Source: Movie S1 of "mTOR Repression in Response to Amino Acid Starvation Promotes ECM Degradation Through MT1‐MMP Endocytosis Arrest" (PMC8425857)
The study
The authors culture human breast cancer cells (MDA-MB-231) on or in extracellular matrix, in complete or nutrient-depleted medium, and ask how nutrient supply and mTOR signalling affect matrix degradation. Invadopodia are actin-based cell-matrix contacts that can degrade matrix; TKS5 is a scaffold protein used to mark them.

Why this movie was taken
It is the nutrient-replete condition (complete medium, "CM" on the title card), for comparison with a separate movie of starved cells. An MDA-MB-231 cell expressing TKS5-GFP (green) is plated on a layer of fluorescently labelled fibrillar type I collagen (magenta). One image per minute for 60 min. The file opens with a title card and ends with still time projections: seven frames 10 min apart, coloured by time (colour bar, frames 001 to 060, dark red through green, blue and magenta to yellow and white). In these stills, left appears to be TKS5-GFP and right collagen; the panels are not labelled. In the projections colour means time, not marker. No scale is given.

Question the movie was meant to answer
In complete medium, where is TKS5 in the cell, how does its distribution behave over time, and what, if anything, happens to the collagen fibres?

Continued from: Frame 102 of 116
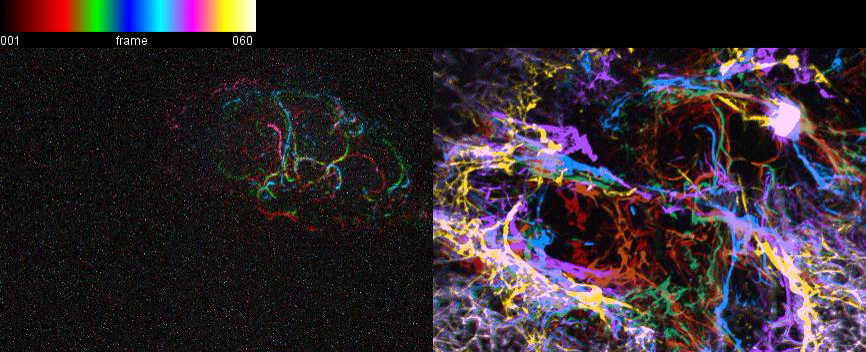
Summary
A fed MDA-MB-231 cell assembles TKS5 scaffold along the collagen fibres it touches. In other work on this cell line, such contacts combine branched-actin pushing with MT1-MMP cleavage, without needing myosin II to expand (PMC6814785); neither actin nor protease is imaged here. At 0 min, TKS5 already formed arcs, rings and short segments on fibres. From 0 to 24 min, collagen loops widened and short segments gave way to fewer, longer TKS5-coated strands that moved with the fibres, while one margin slowly advanced. Long fibres then failed: one vanished along most of its length between 25 and 26 min, and the central strand thinned and came free by 35 min. TKS5 stayed bright on the remaining hooks, which shortened until about 49 min. From about 34-36 min the tapered rear withdrew, so the cell was already migrating while its contacts declined. Weaker TKS5 lined collagen at the new front, including the strand facing the neighbour, which failed at 53-54 min. By 54 min the last bright central contact had almost faded. The lower border broke up at 57 min, and by 70 min the cell had moved more than its own length and partly left view. Beside it, a larger opening without detectable TKS5-GFP widened while its collagen rim compacted.

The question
The movie answers this partly. TKS5 location and behaviour are clear: it lies mainly in arcs along collagen fibres beneath the cell (frames 16-40), follows moving fibres, persists on some broken ends (frames 46-61), then becomes mostly diffuse with weak signal on collagen at the front (frames 65-81). The diffuse pool stays nearly level after 30 min, so bleaching explains little of the loss. The projection (frame 102) shows mostly displaced arcs rather than fixed sites. Collagen is clearly bowed, displaced, bundled, broken and cleared, as frames 40, 61 and 77 show. Proteolysis is plausible but unproven, because pushing, traction, rupture and focus change can also remove fibres from view. The separate starved movie shows TKS5 puncta on a far less displaced matrix, as expected if nutrients favour elongated, fibre-moving contacts. That is one labelled cell per condition, and mTOR is not tested.

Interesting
1. TKS5 stayed on fibres after they broke and curled (26-45 min). The scaffold may need collagen contact more than fibre tension. I am confident of the persistence, less of the cause. Laser cutting has shown recoil of such fibres (PMC6814785); following TKS5 and a tension sensor on the cut ends would test this.

2. The large opening expanded and compacted its rim without detectable TKS5-GFP. An unlabelled neighbour is probable, perhaps using endogenous TKS5 or TKS5-independent force. The expansion is clear; the cell is inferred. A membrane label, endogenous TKS5 staining, and TKS5 knockdown with protease or myosin inhibition would separate these.

3. Bright contacts declined while the cell was already leaving (34-54 min), and TKS5 puncta under its centre travelled with it. Fibre loss may end scaffold assembly and free the rear, or migration may carry the cell off its contacts. The overlap is clear, the causal order is not. The puncta are probably vesicles rather than matrix contacts. Collagen patches of defined size, protease-resistant collagen and an endosome marker would test these ideas.

